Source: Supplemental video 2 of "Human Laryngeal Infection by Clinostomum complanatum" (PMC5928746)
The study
A previously healthy 20-year-old man had a foreign body sensation in the throat for 2 days, beginning a day after eating raw mullet. Laryngoscopy found a worm on the left arytenoid. It was removed with forceps, which partially tore it, and was then examined to identify it.

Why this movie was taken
To record the live worm after removal and before it was fixed and stained. One worm is seen in a round, lit microscope field with black surroundings. No stain, fluorescent marker or experimental treatment is described for this view; colours appear to be those of the unstained worm and the light. Single panel. Magnification, scale, frame interval and real duration are not stated, and the first and last frames show no clock or scale bar.

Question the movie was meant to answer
What are the body form and visible structures of the worm, and how, if at all, do its shape and position change over time?

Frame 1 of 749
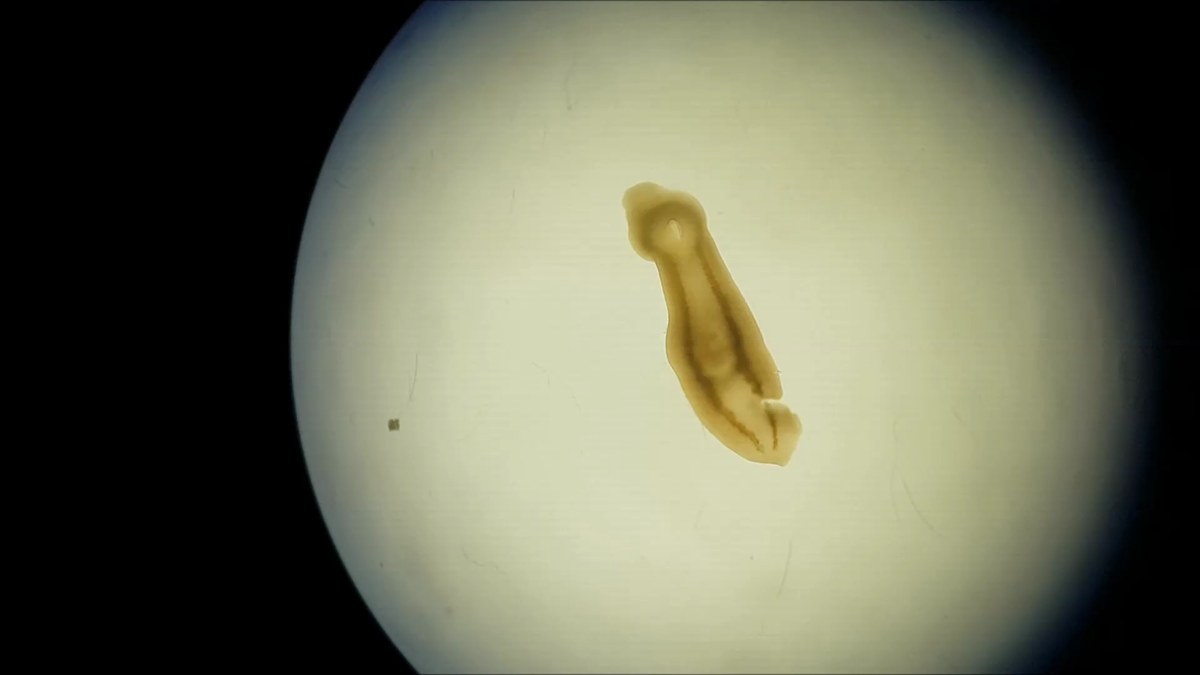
The worm is a digenean fluke, a soft flatworm that holds onto its host with muscular suckers and has a blind, forked gut. Its form, and the raw fish and throat attachment in the history, fit a clinostomid, probably Clinostomum. In that group, larvae encysted in fish normally mature in the mouth and throat of fish-eating birds, and people are accidental hosts.

The thick-walled ring with a pale, slit-like opening is most likely the ventral sucker, which marks the front of the body; the paler lobe beyond it would carry the smaller oral sucker, not resolved here. Two dark, slightly ragged intestinal caeca run back from this region almost to the tail, their contrast probably coming from gut contents, perhaps digested blood. Between them, toward the rear, a denser mass is probably the developing reproductive complex. Flukes have no skeleton, so circular, longitudinal and oblique muscles reshape the body by squeezing its nearly constant volume of tissue.

The worm now lies partly extended, its front lobe skewed to one side and its mid-body wider than the neck. A deep notch near the tail interrupts one caecum, consistent with forceps damage. The movie tests whether the torn animal's muscles still work; one frame cannot show that.

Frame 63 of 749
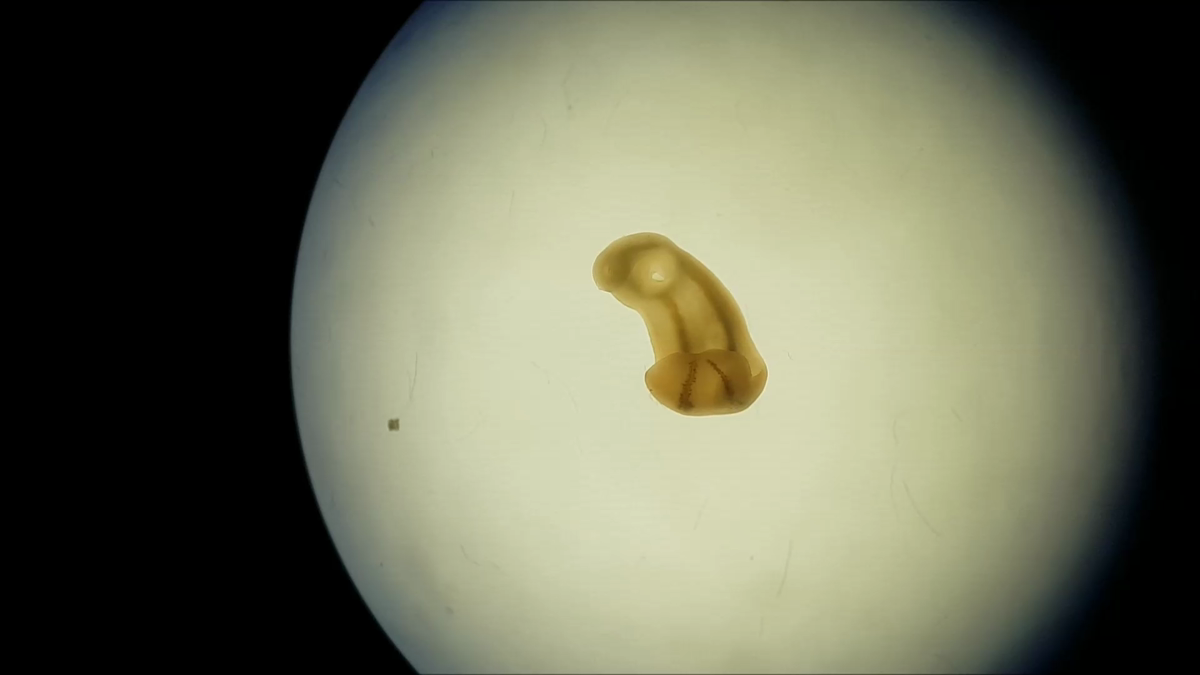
The fluke is alive and its muscles still work despite the tear: it folds its tail over its own body, then shortens and bends its front end. The hind edge curls up first, and the whole torn rear soon lies as a flap over the hind third of the shortened body, hiding the notch. The flap looks darker because light crosses two layers of tissue, and its caeca stand out as ragged, granular lines. Longitudinal muscles contracting on one face would produce this curl, probably the ventral face, since the sucker opening faces us.

As the flap spreads forward, the trunk shortens and the front lobe swings sideways toward the flank opposite the notch, becoming broad and rounded. Stronger longitudinal contraction along that intact flank would explain the bend. The sucker's slit also shrinks to a small, rounder gap, through its own muscles or the changing tilt of the body. Debris in the field stays put, so the worm is not simply drifting. Both ends draw inward, which suggests neither sucker is anchoring it for crawling.

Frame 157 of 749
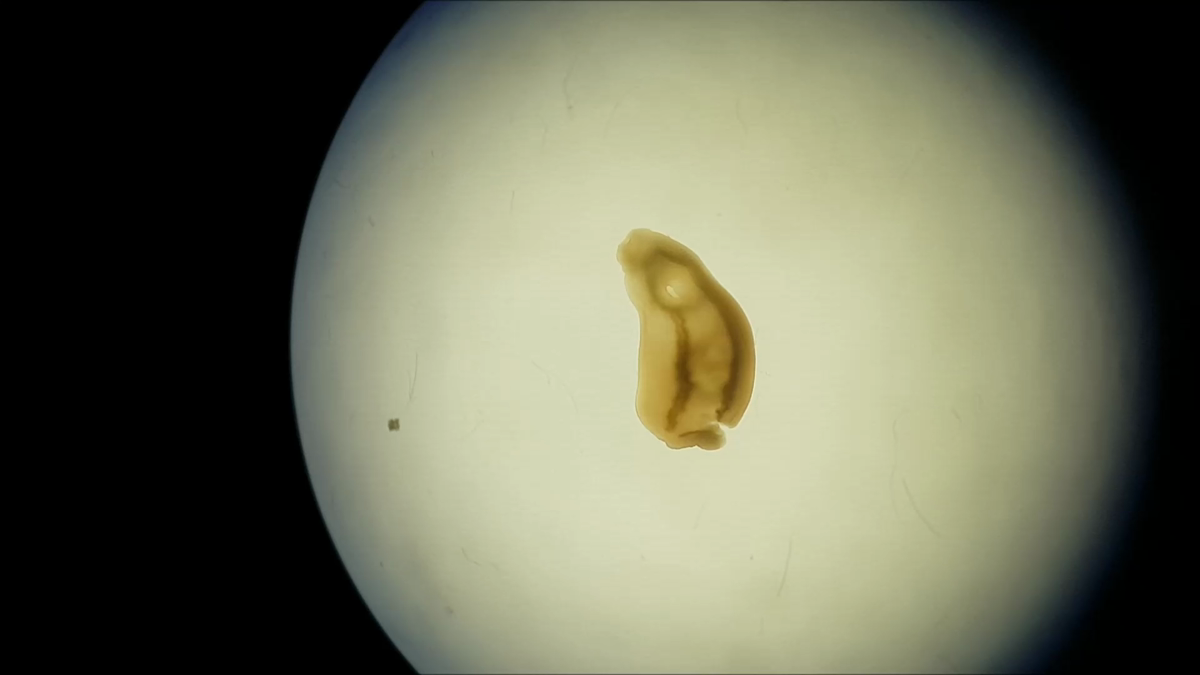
The fluke now reverses its fold, the rear first and the front later, so the two ends are not locked into a single whole-body contraction. The tail flap draws back off the mid-body, uncovering both caeca and the tissue between them. Relaxing ventral longitudinal muscles, helped by their dorsal opponents, would explain this. Recovery is incomplete: a small dark lobe is still turned over at the hind end, and the notch gapes again between it and the flank. The tear may keep that lobe from being pulled flat, though it could simply still be contracted.

The front stays hooked sideways while most of the flap unfolds, then swings back toward the body axis and narrows to a blunt tip. Circular muscles squeezing the forebody as its bent flank relaxes would probably do this. The tip's small, uneven shoulders may be the collar-like fold known around the oral sucker in clinostomids, but it is not clear enough to confirm. The worm has changed shape without clearly travelling.

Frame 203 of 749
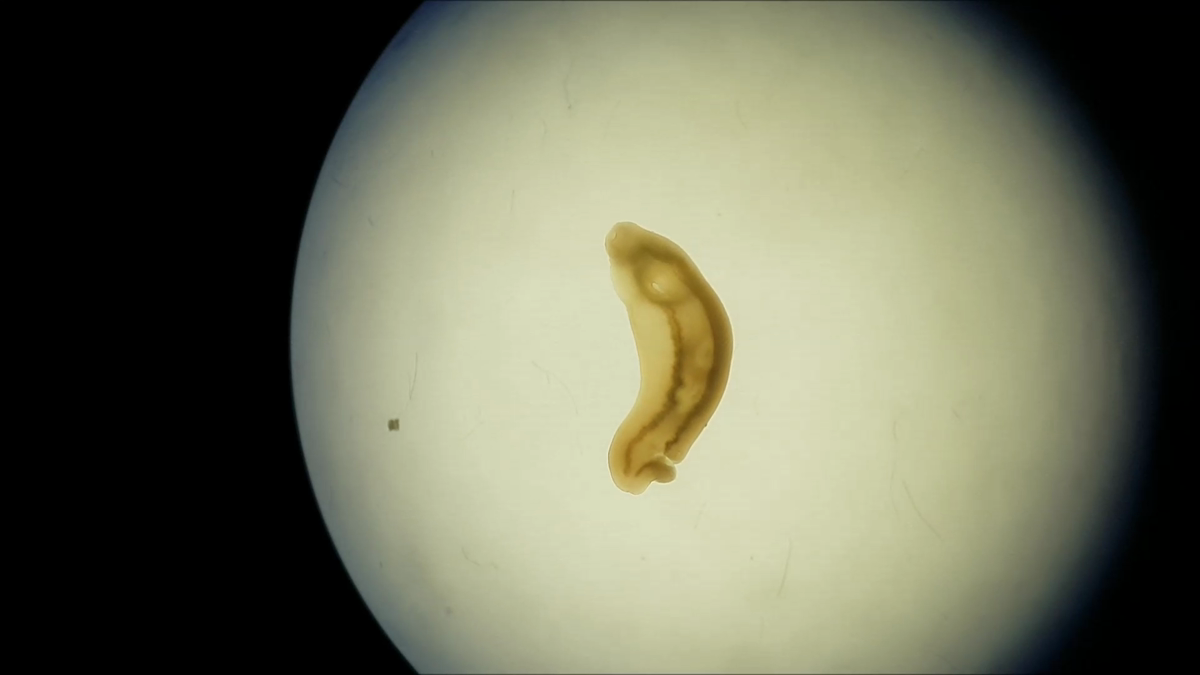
The fluke now lengthens and thins, with little change at first and then a steady stretch led by the rear. As the trunk narrows, the hind end pushes out well behind its earlier position while the front tip moves only slightly. Circular muscles squeezing a nearly constant volume, while longitudinal muscles relax, would produce this. The caeca are stretched with the body: they become longer and thinner, and lie closer together.

The trunk also bows into a C, with the intact flank on the inside, so longitudinal muscles there are probably shorter than those opposite. The tear may weaken the opposing pull at the rear, but a normal bend would look the same. The hind lobe travels with the tail yet stays folded, holding a short hooked line that is probably a piece of caecum. Its persistence through this extension favours tear damage over simple contraction. A pale spot at the tip could be the oral sucker opening. Extending mainly backward gains the worm no clear forward progress.

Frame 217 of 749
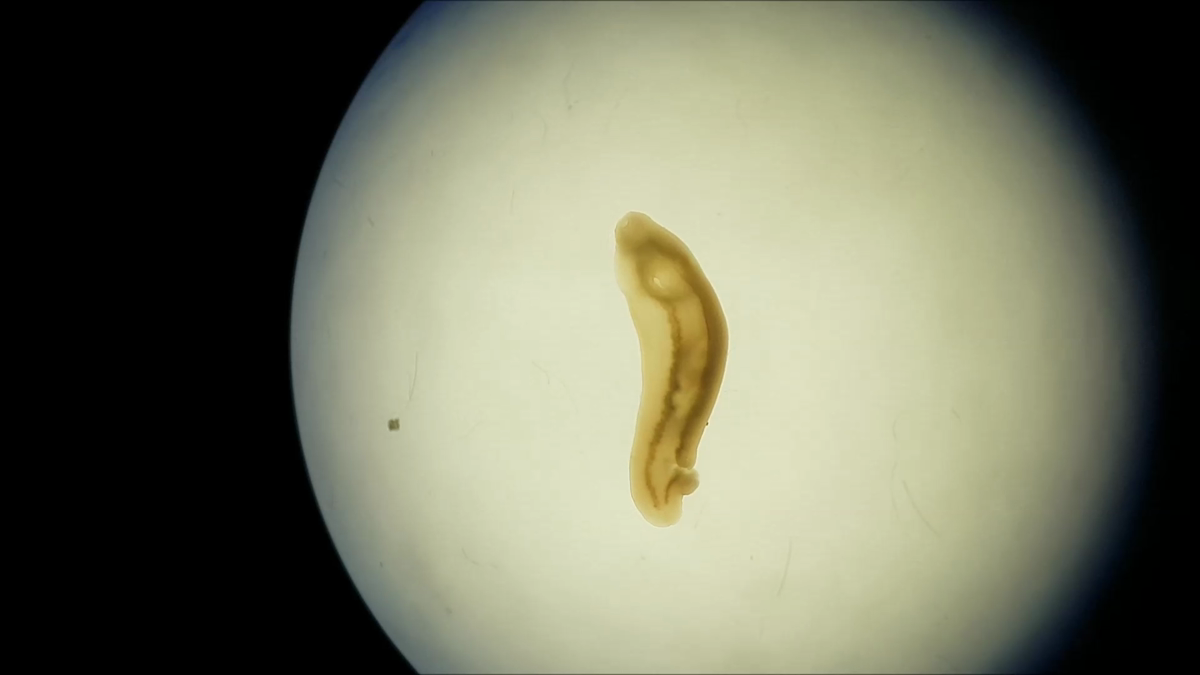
The fluke keeps lengthening and now opens its C-shaped bend, mainly at the rear. The tail swings steadily toward the torn flank while pushing farther back, and the trunk narrows slightly. Longitudinal muscles along the intact, inner flank are probably relaxing while circular muscles keep squeezing; rising internal pressure would itself help straighten a soft body. That the rear can swing this way weakens the idea that the tear caused the bend, although active pull on the torn side is not proven.

Stretching also clarifies the injury. One caecum reaches the front edge of the notch, and the short dark line behind it curves from near the tail tip into the lobe, so this is probably the same caecum, cut or kinked at the tear. The lobe stays a compact knob while the tail extends past it, making it look more like a torn, bulging edge than a folded tail tip.

The ventral sucker barely shifts as both ends move away from it, the front only slightly. It could be holding on, but simple two-way stretching would look the same.

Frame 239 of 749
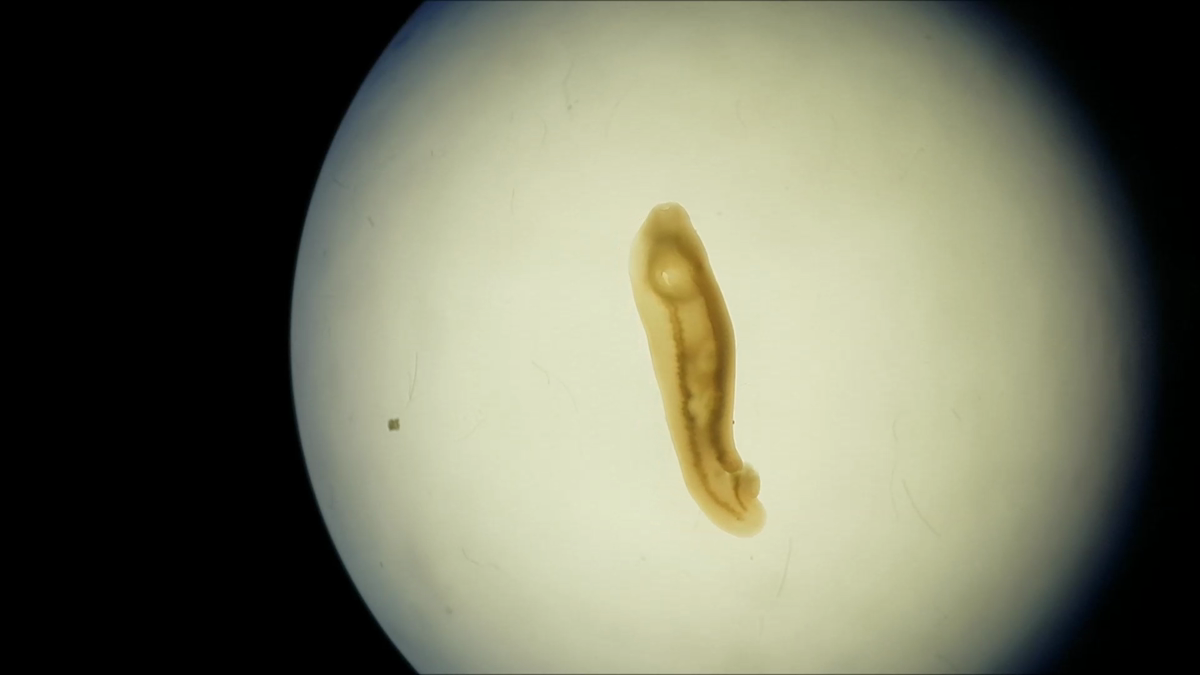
The fluke undoes its C-bend and then carries its rear past straight, so the tail now curves toward the torn flank. Both ends swing to that side while the middle shifts little, which is true bending rather than the whole worm turning or drifting. Internal pressure alone could straighten the body, but this overshoot suggests that longitudinal muscles on the torn side are still pulling, at least near the notch. Tissue shortened or stiffened by the tear might bias the bend in the same direction, so active contraction is likely rather than certain.

The tail stops extending backward early in the swing and mostly moves sideways, while the front tip pushes slightly forward and lines up with the trunk. The forebody narrows to a blunt end with faint shoulders and the pale spot at its tip, strengthening the case for an oral sucker there. The torn lobe, with its piece of probable caecum, is carried into the crook of the bend without flattening.

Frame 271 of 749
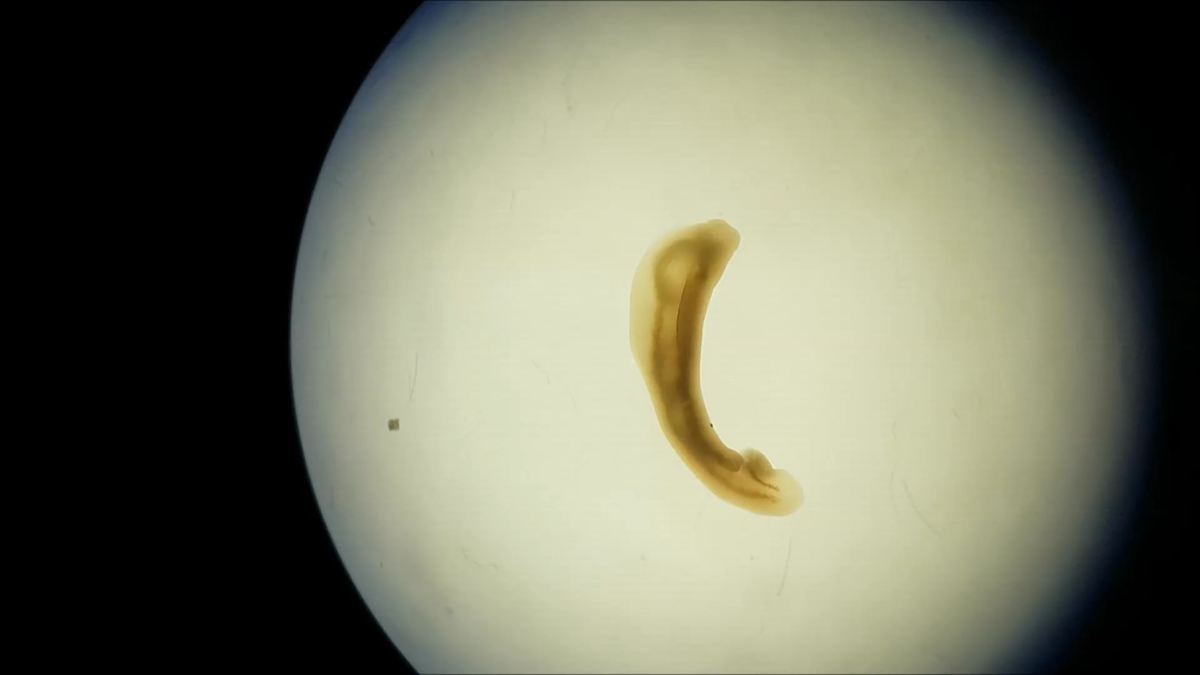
The fluke bends into a strong C with its torn flank on the inside, the mirror image of its earlier bend. Front and tail swing toward that side together and steadily from the start; the ends then nearly stop swinging and the trunk hollows last. The front curves far from the injury, so longitudinal muscles are probably contracting along most of that flank; stiff tissue at the tear could hardly explain it alone. Both flanks therefore still seem able to shorten, and the tear has not split the body's motor control.

The inner margin also appears to roll over the ventral face as the trunk hollows: a sharp edge forms beside a dark band of overlapping tissue, the trunk narrows, and the sucker slit fades from view. Ventral muscles may be pulling too, although twisting about the long axis could contribute.

The lobe now loosens, and its dark line runs nearly parallel to the opposite caecum, supporting its identity as the injured caecum.

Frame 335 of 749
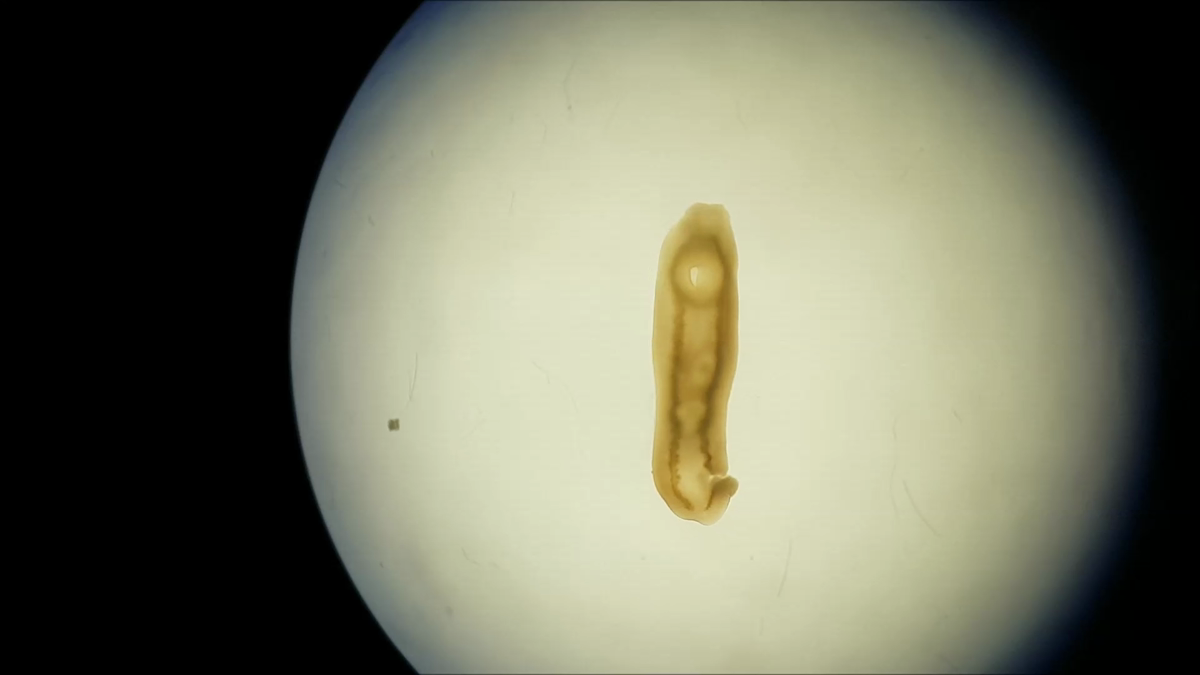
The fluke holds its bend toward the torn flank, then releases it in two steps, first straightening and then unrolling. The tail curls only slightly farther before the posture holds, so the muscles along that flank can apparently keep up a pull. The tail then swings back and the trunk straightens while the folded margin still covers part of the ventral face. That margin opens last and quickly, exposing both caeca and the ventral sucker, with its slit open again. The rolling and side bending are therefore at least partly separable, probably because ventral or transverse fibres relax after the flank's longitudinal muscles. Elastic recoil and the opposing muscles could speed the final opening.

This order favours a folded margin over simple twisting for the earlier dark band. The front now ends in a squarer tip with paired shoulders, strengthening the case for an oral collar. The torn lobe sticks out beside the notch even with the trunk flat, consistent with lasting damage. The sucker moves sideways by about half its width, mostly as the margin opens, which suggests it is not firmly attached; the worm again changes posture without clear travel.

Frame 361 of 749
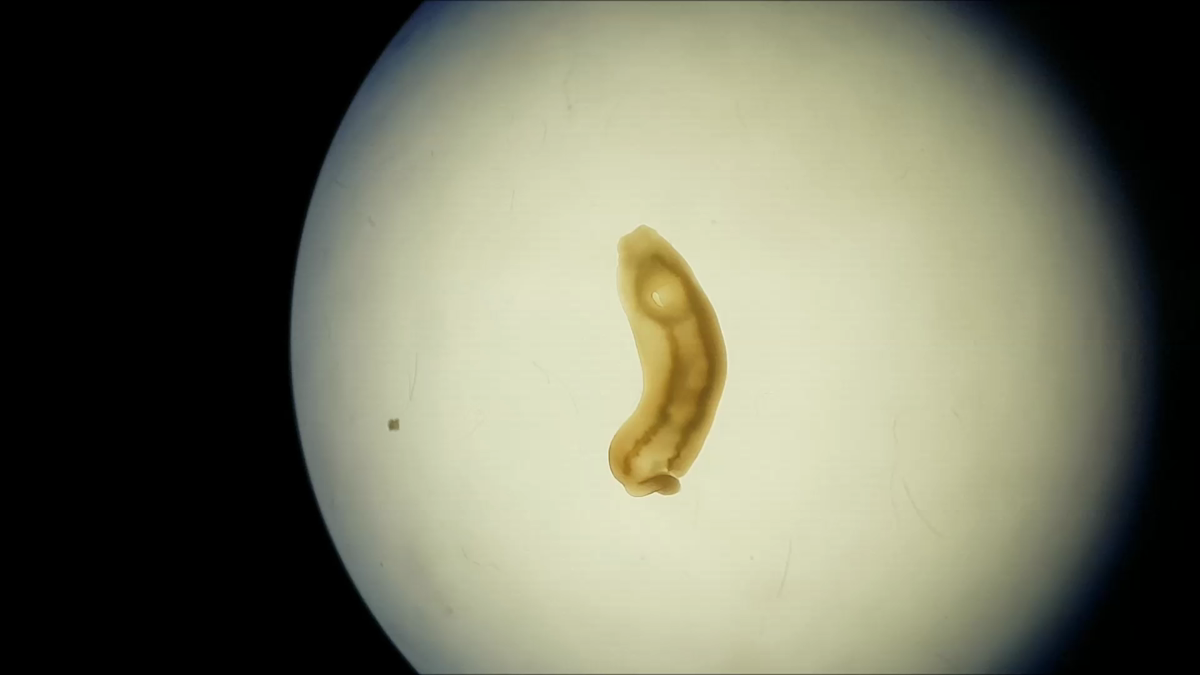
The fluke bends back toward its intact flank, repeating its first C posture, so it can shorten either flank in turn. Both ends start swinging that way slowly. The front then moves faster and slows late, while the tail keeps swinging. Longitudinal muscles along the intact side are probably contracting: tissue on the inner flank broadens as that side shortens, and the opposite caecum comes to lie close to the outer margin. A slight roll about the long axis could add to this asymmetry, but the sucker slit stays in view and the margin does not fold over as it did in the last bend.

The ventral sucker now shifts by nearly its own width, weakening the idea that it is firmly attached. The worm as a whole edges sideways as its ends draw inward, but gains no forward ground. At the rear, the torn lobe turns with the tail and ends up across the hind margin, still thick and unflattened.

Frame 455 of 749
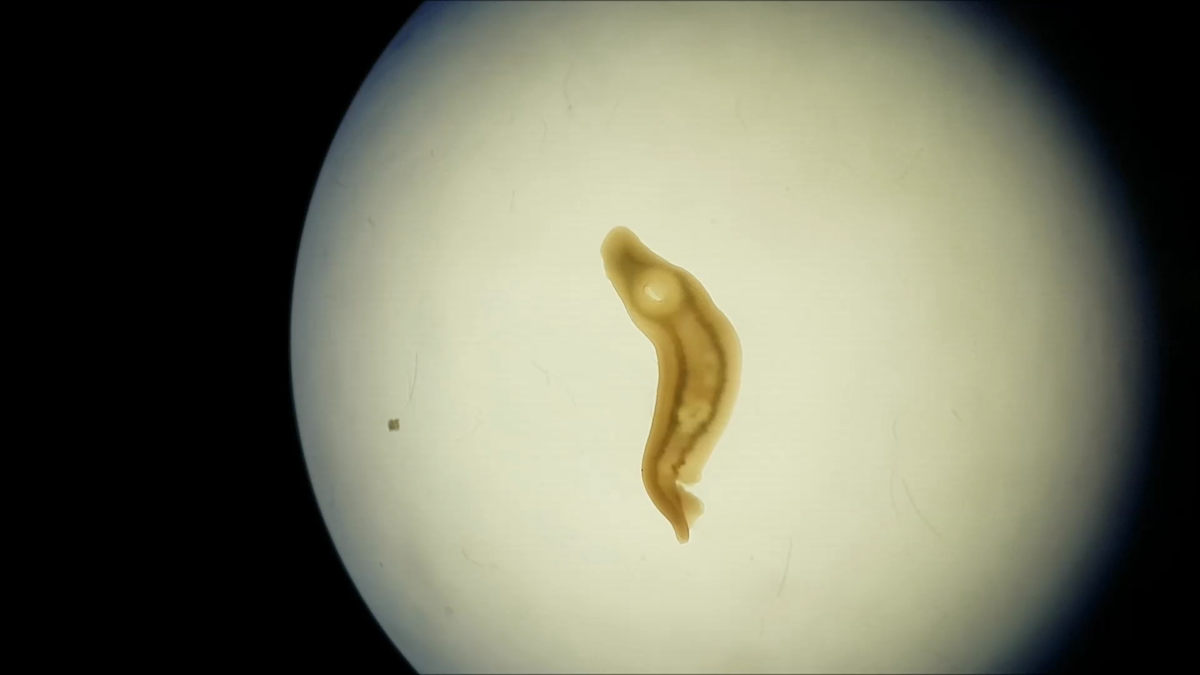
The fluke holds its C-bend, then unfolds and lengthens its rear, rolls it up lengthwise, and finally narrows its forebody. The hold is long and almost still; the tail then opens backward quickly, probably as ventral longitudinal muscles relax and circular muscles squeeze. As it opens, its intact margin appears to curl over the ventral face: the tail turns dark and narrow, a sharp edge runs from the notch to the tip, and the caecum there is lost from view. The pointed tail is therefore probably a folded sheet rather than tissue squeezed thin, and transverse or oblique fibres may do the curling. The front narrows last. The tail tip ends up bending toward the torn flank while the trunk still bows the other way, a shallow S that suggests flank muscles are controlled regionally.

The trunk also rolls partly back about its long axis: a pale strip now lies outside the torn-side caecum, while the other caecum nears its own margin, so rolling did contribute to the earlier asymmetry. A pale, lobed body stands out between the caeca toward the rear, probably part of the reproductive complex.

The lobe opens into a thin, pale flap beside the notch, correcting my view of it as permanently thickened; its earlier darkness was largely folding. No clear caecum shows inside it, weakening that identification.

